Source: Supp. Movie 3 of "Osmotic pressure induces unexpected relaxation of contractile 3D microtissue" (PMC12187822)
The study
The authors grow 3D microtissues of cells in collagen I, suspended between two flexible T-shaped PDMS cantilevers whose deflection reports tissue force. They add dextran to the medium to apply osmotic pressure and test how it affects tissue shape and contractility. Large dextran (2 MDa) is kept out of the tissue and loads cells and matrix together; small dextran (10 kDa) enters the collagen and is used to load the cells only.

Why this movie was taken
It is the small-dextran condition, for comparison with large dextran. One NIH 3T3 (mouse fibroblast) microtissue is seen from above in brightfield, its long axis horizontal between the two cantilevers. Top: brightfield alone. Bottom: same images overlaid with displacement vectors from particle image velocimetry, relative to the first image; colour gives size (0 to 6 µm, blue to dark red). 1 kPa of small dextran is added at 12 min; a label marks it. Printed clock (hours:minutes) 00:00 to 00:58, one frame per 2 min. Scale bar 50 µm.

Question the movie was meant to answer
Does small dextran change the tissue's shape or length or move the cantilevers, and if so where, in which direction and when?

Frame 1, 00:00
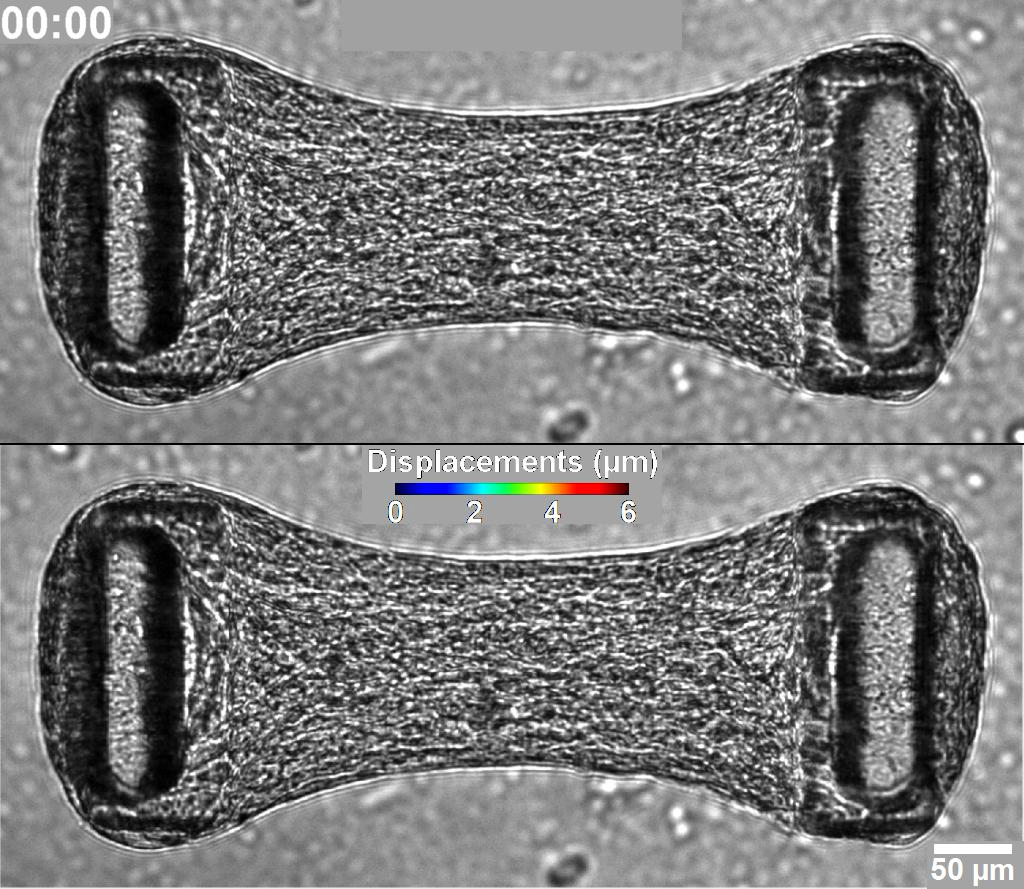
The NIH 3T3 fibroblasts have compacted their collagen I gel into a single tissue held between two flexible PDMS cantilevers, and they are probably keeping it under steady tension. In such tissues, cells grip collagen through integrins and pull with actomyosin, and the bending of the cantilevers balances that pull. The shape fits this: the free sides curve inward to a waist of roughly 140 µm, against about 235 µm at the ends, as expected when contractile tension works against two fixed anchors. Along the middle, cells and matrix form streaks parallel to the long axis, and near the caps they fan out toward the cap corners, probably following the main tension lines; brightfield cannot separate cells from fibrils. The tissue wraps around both caps with smooth, intact edges.

The coming test is whether 1 kPa of 10 kDa dextran, which enters the collagen, alters this balance by acting on cells alone. Water loss at 1 kPa should be tiny beside the hundreds of kPa of medium osmolarity, so any sizeable response would suggest active contractility rather than simple cell shrinkage. This is the untreated state and the displacement reference, so no vectors appear, and a single frame cannot show whether tension is already drifting.

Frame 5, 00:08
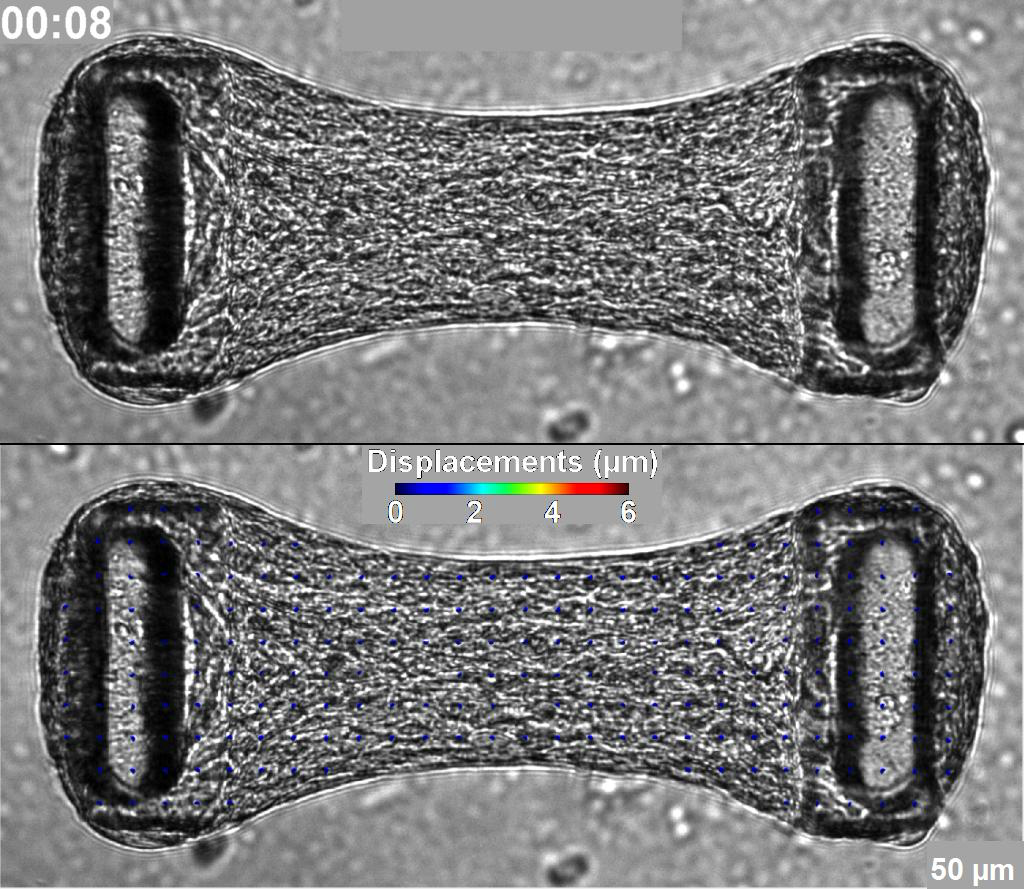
The fibroblasts hold the tissue at a steady mechanical balance before dextran arrives. Over these 8 minutes the waist, length and both cantilever caps stay in place, and every displacement vector remains a dot at the bottom of the scale, well under 1 µm. Because the cantilevers bend with force, their stillness means that net tension is not drifting measurably, which settles the question left open by the first frame. Actomyosin pull is probably being matched by the elastic resistance of the cantilevers and collagen.

Steady does not mean inactive: fine texture is changing locally, most clearly beside one cap, where slender bright streaks sharpen and shift slightly. These are probably cells or their protrusions moving along the matrix, though small focus changes could contribute. Such local remodelling apparently cancels out at tissue scale. This quiet baseline means that a coherent displacement of a micrometre or more after 12 min would stand out.

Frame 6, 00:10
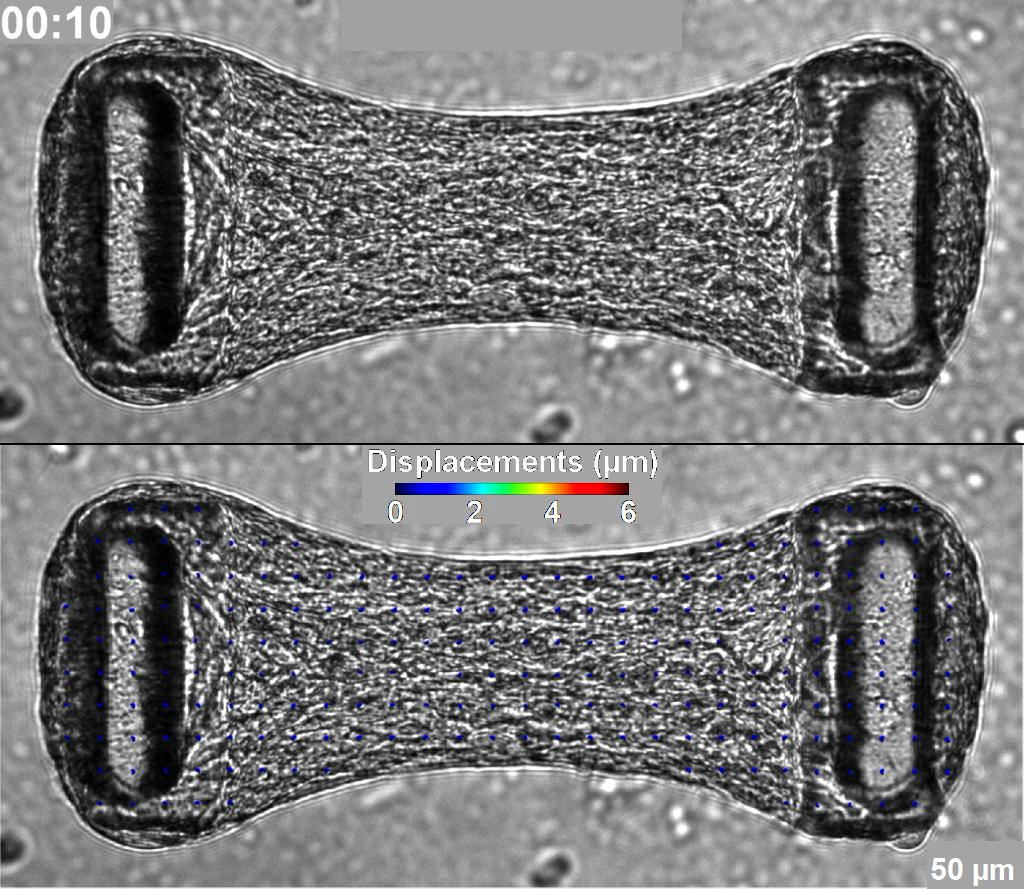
The fibroblasts keep the tissue in the same mechanical balance in the last frame before dextran is due. The waist, the length and both caps hold their positions, and the displacement vectors are still dots across the tissue. Whatever the cells are exerting on the collagen is therefore still matched by the cantilevers and matrix, giving a 10-minute baseline without measurable drift.

The one distinct local change is at the outer edge beside one cap corner, where the smooth tissue surface, already slightly raised at 00:08, now bulges as a rounded lobe about 20 µm across. The lobe swells out of the existing edge rather than arriving from the medium, and it is as broad as a whole cell, so it is probably a flattened surface cell rounding up as cortical actomyosin tightens; a large bleb remains possible. It appears before dextran, so it cannot be an osmotic response, and the neighbouring tissue does not move with it, so it has no visible effect on overall tension.

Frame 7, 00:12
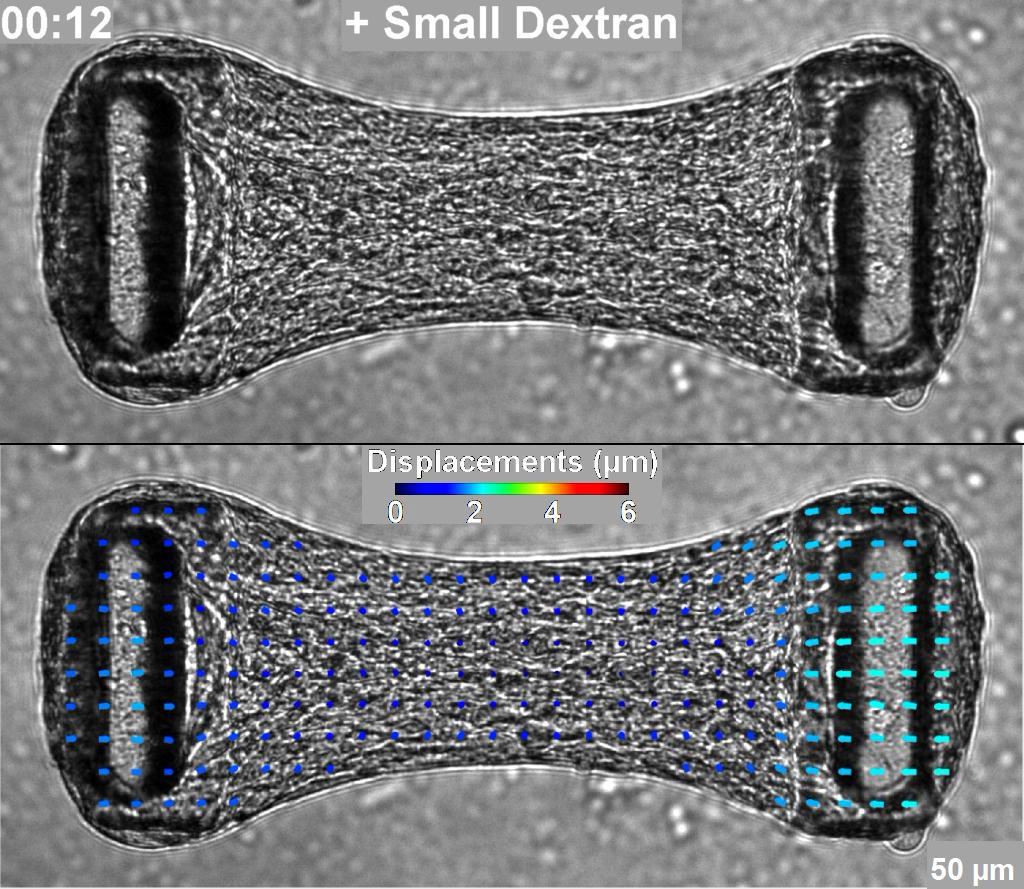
The tissue shrinks along both axes in the first frame after dextran. Both cantilever caps move toward each other, one by about 2 µm and the other by roughly 1 µm, and the free edges move in together, so the waist narrows by about 1.5 µm, just over 1% of its width. The middle stays nearly still and the surroundings do not move, which argues against stage drift, and the change stands out from the quiet baseline. Displacement falls off steeply just inside the caps, so most of the shortening is near the ends.

If the caps are bending the cantilevers further, the pull on them has risen. Stronger actomyosin contraction could do this, but shrinking in length and width together also fits a brief squeeze of the whole tissue: dextran that has not yet entered would draw water out of the collagen. In cell aggregates, matrix is far more compressible than cells (PMC8064752), so matrix would give way first. Tissue thickness is not visible, so volume loss is not proven, and one frame cannot exclude a disturbance from the added fluid; persistence is the test. The surface lobe remains, favouring a rounded cell over a short-lived bleb.

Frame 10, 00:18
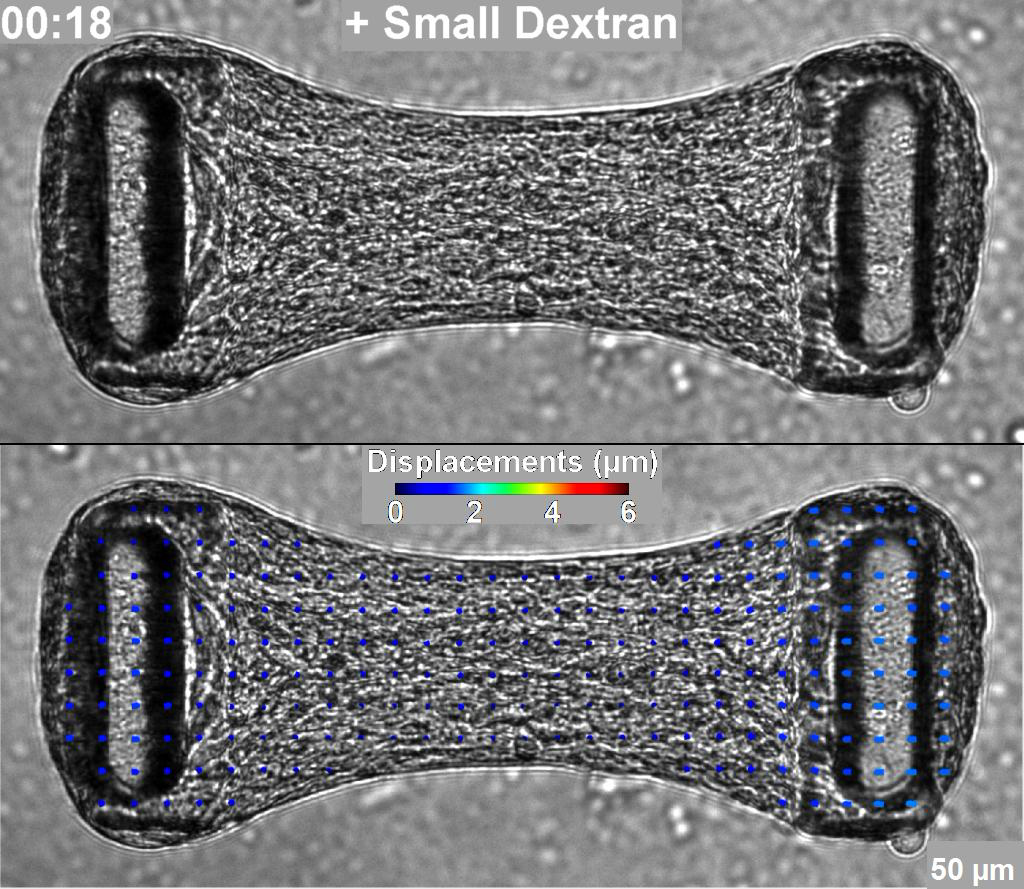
The tissue is expanding back toward its starting shape, quickly in width and more slowly in length. The waist regains about half of its lost width by 00:14 and nearly all of it by 00:18. The cap that had moved about 2 µm now sits 1 to 1.5 µm from its origin, and the other is within about 0.5 µm, so a little under half of the shortening has reversed, most of it in the first four minutes. The middle stays nearly still throughout. The cantilevers are therefore partly unbending, and part of the extra pull on them remains.

This weakens my earlier suggestion of a stronger actomyosin contraction, which would more likely have been sustained. One possibility is that 10 kDa dextran briefly loaded the tissue from outside, then diffused into the collagen and cancelled that gradient, letting the matrix take water back; a disturbance from adding fluid, or a short contractile pulse, could look similar. The still-displaced cap leaves a residual shortening to follow.

Near one waist edge, a rounded outline becomes clearer, probably a single cell rounding up, with no visible effect on its neighbours.

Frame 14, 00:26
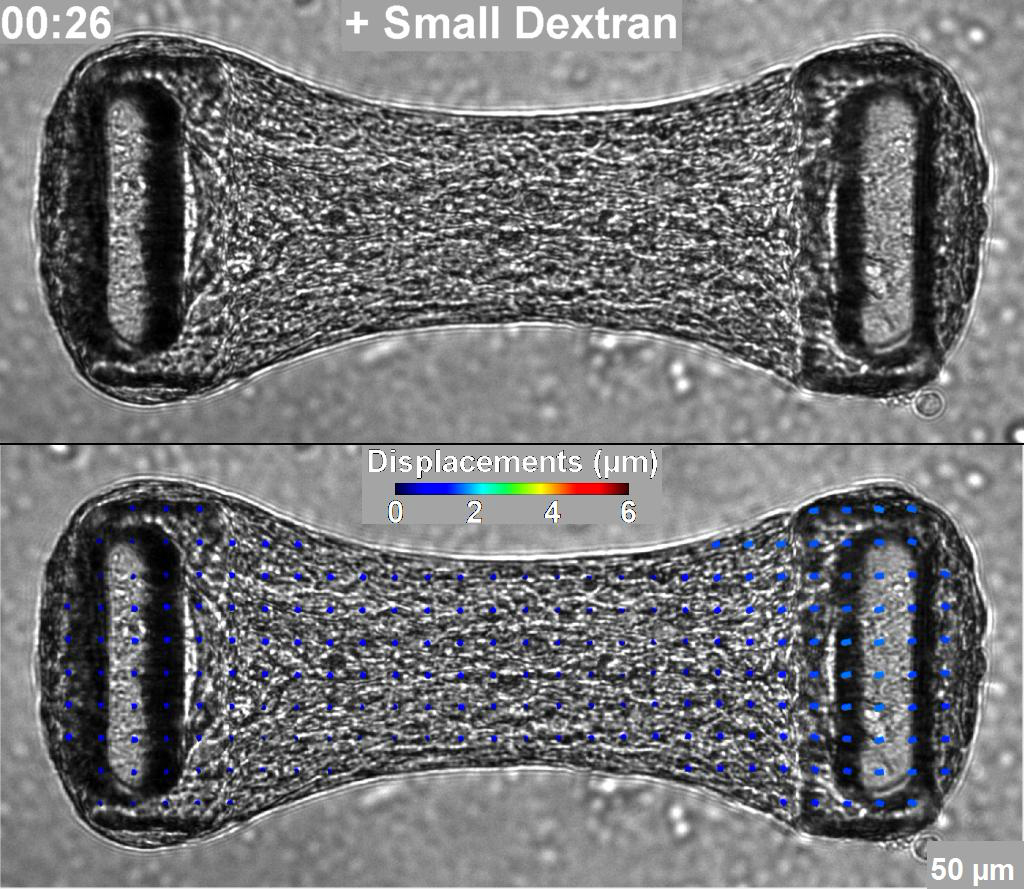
The tissue has settled close to its original length, with a small, lopsided residual shortening. One cap has returned almost to its starting position, while the other stays 1 to 1.5 µm inward with no further clear recovery; the middle and waist hold still. A steady tissue should pull both cantilevers with equal force, so this asymmetry is hard to explain by higher tension alone. Unequal cantilever stiffness, a local rearrangement at one cap or slight drift could contribute. Sustained 10 kDa dextran therefore produces no large contraction, consistent with osmotic balance across the collagen, though the movie does not show dextran entry.

The surface lobe pinches at 00:22 into a small part and a larger round one. By 00:26 the larger part is a sphere about 13 µm across, beside a trail of small fragments, so it was probably a rounded cell that has partly lost its hold on the tissue rather than a bleb. Near the recovered cap, a bright granular cluster emerges, perhaps a blebbing cell. The rounded outline at the waist fades after about 10 minutes, so that cell may have rounded only briefly or moved out of focus.

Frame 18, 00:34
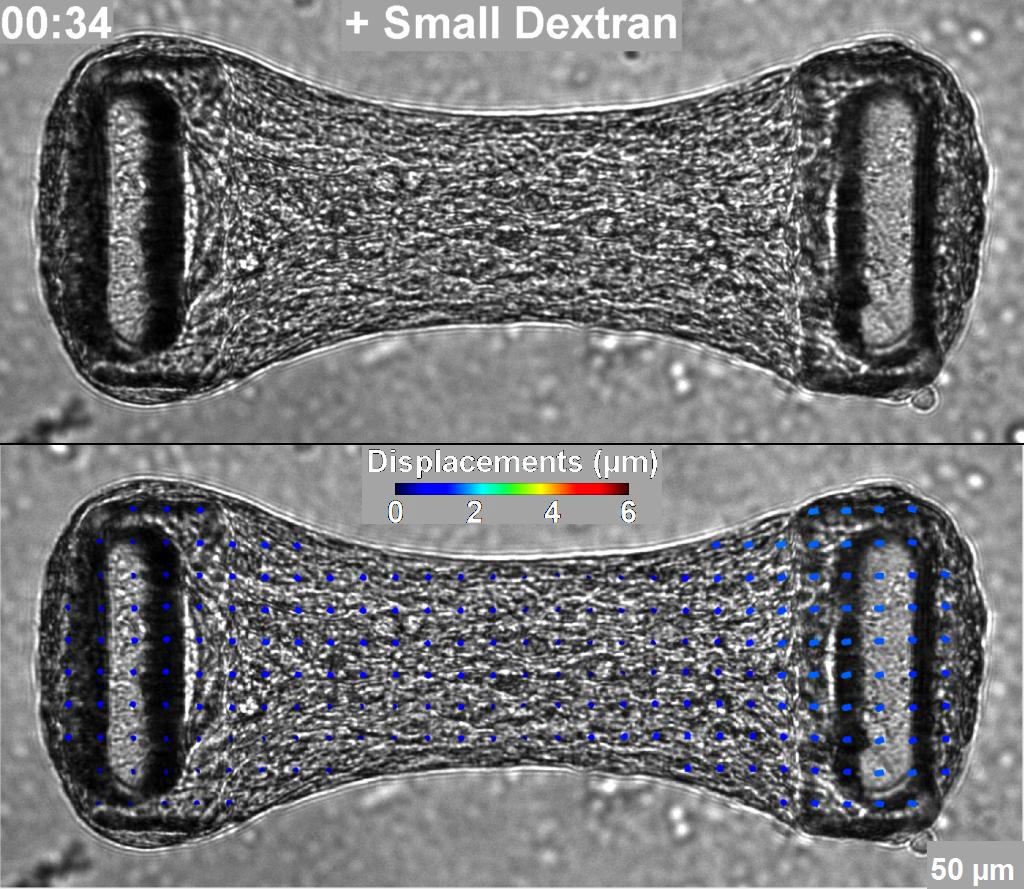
The tissue keeps its mechanical balance with dextran still in the medium. For 8 more minutes the waist and middle hold still, one cap stays about 1 µm inward and the other remains close to its start. The lopsided offset neither grows nor relaxes, which argues against continuing drift and favours a small settled rearrangement at one end. The cells show no delayed contraction at tissue scale, as expected if 10 kDa dextran has equilibrated across the collagen, though its entry remains unseen.

Individual cells keep changing. The granular cluster near the recovered cap becomes more compact and brighter, probably one cell rounding, blebbing or dying. Within the body, an oval outline at 00:30 is replaced at 00:32 by two round ones side by side, each about 13 µm across, and they are still paired at 00:34. A dividing cell would look like this, but without labelled nuclei two neighbouring cells rounding together cannot be excluded. Another rounded outline nearer the far cap sharpens over the same minutes. The texture around them stays equally sharp, so a focus change is unlikely to explain them. The sphere at the other cap has moved back against the tissue edge and is probably still tethered. None of this visibly alters net tension.

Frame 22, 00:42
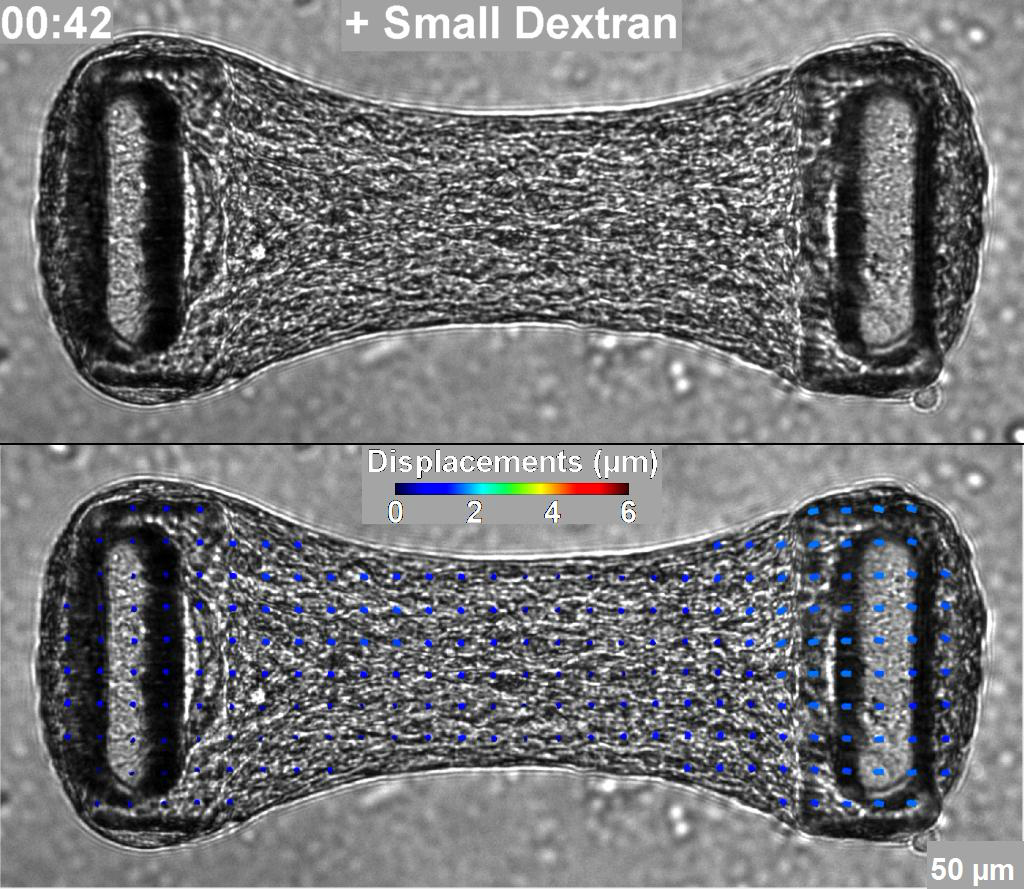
The tissue keeps its overall balance 30 minutes after dextran. The waist and middle outline hold, one cap stays close to its start, and the other remains roughly 1 µm inward, with at most a few tenths of a micrometre added. So the cells still show no delayed contraction large enough to bend both cantilevers. A patch of the body on the recovered-cap side creeps toward the tissue middle, gaining a few tenths of a micrometre to reach nearly 1 µm, while that cap does not follow. The gain is gradual rather than a sudden step, as expected for slow local remodelling of cells and matrix, though so small a shift could partly reflect changing texture.

The granular cluster near the recovered cap condenses into one compact, bright body, mostly by 00:38, and ends several micrometres further into the tissue. Its neighbours move much less, so it is probably a single rounded or dying cell shifting within the matrix. The paired rounded outlines fade from 00:36 and the one nearer the far cap fades more slowly, while the matrix around them stays equally sharp. Cells that rounded briefly and then flattened again fit this better than a passing focus change. The sphere stays at the tissue edge, supporting a tether.

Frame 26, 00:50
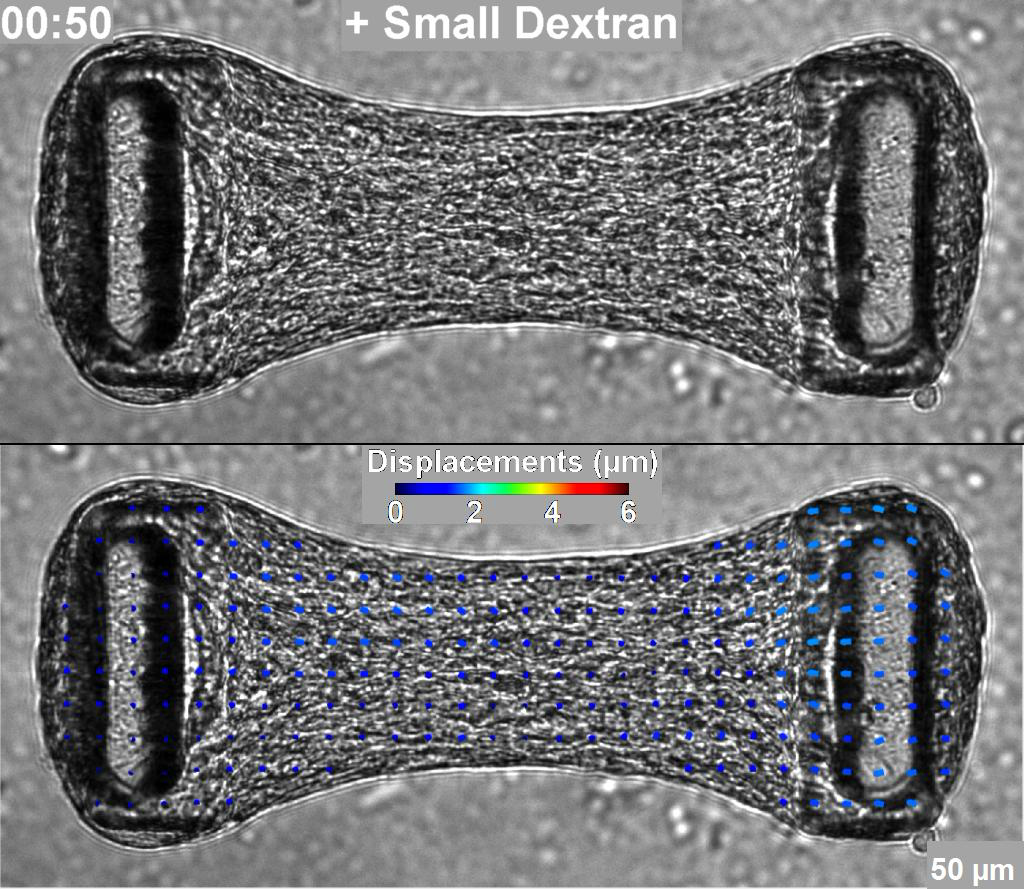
The tissue keeps its overall mechanical balance nearly 40 minutes into dextran exposure. The waist and outline hold, one cap stays near its start, and the other remains slightly more than 1 µm inward, with any gain at most a few tenths of a micrometre. The cells therefore still show no delayed contraction strong enough to pull both cantilevers in.

Inside the body, the patch near the recovered cap persists and strengthens slightly, to about 1 µm over several neighbouring positions. That makes texture flicker less likely and supports slow local rearrangement of cells and collagen. Because the adjacent cap does not follow, the strain is probably absorbed within the matrix between them.

The compact bright body nearby is still rounded at 00:44, roughly 8 by 7 µm. From 00:46 it flattens in place, and by 00:50 it is a thin bright streak about 9 by 3 µm. A rounded cell respreading along the matrix would look like this, though one breaking up or moving partly out of focus could too, so its earlier brightness alone does not establish death.

The sphere stays against the far cap's edge, as a tethered cell would.

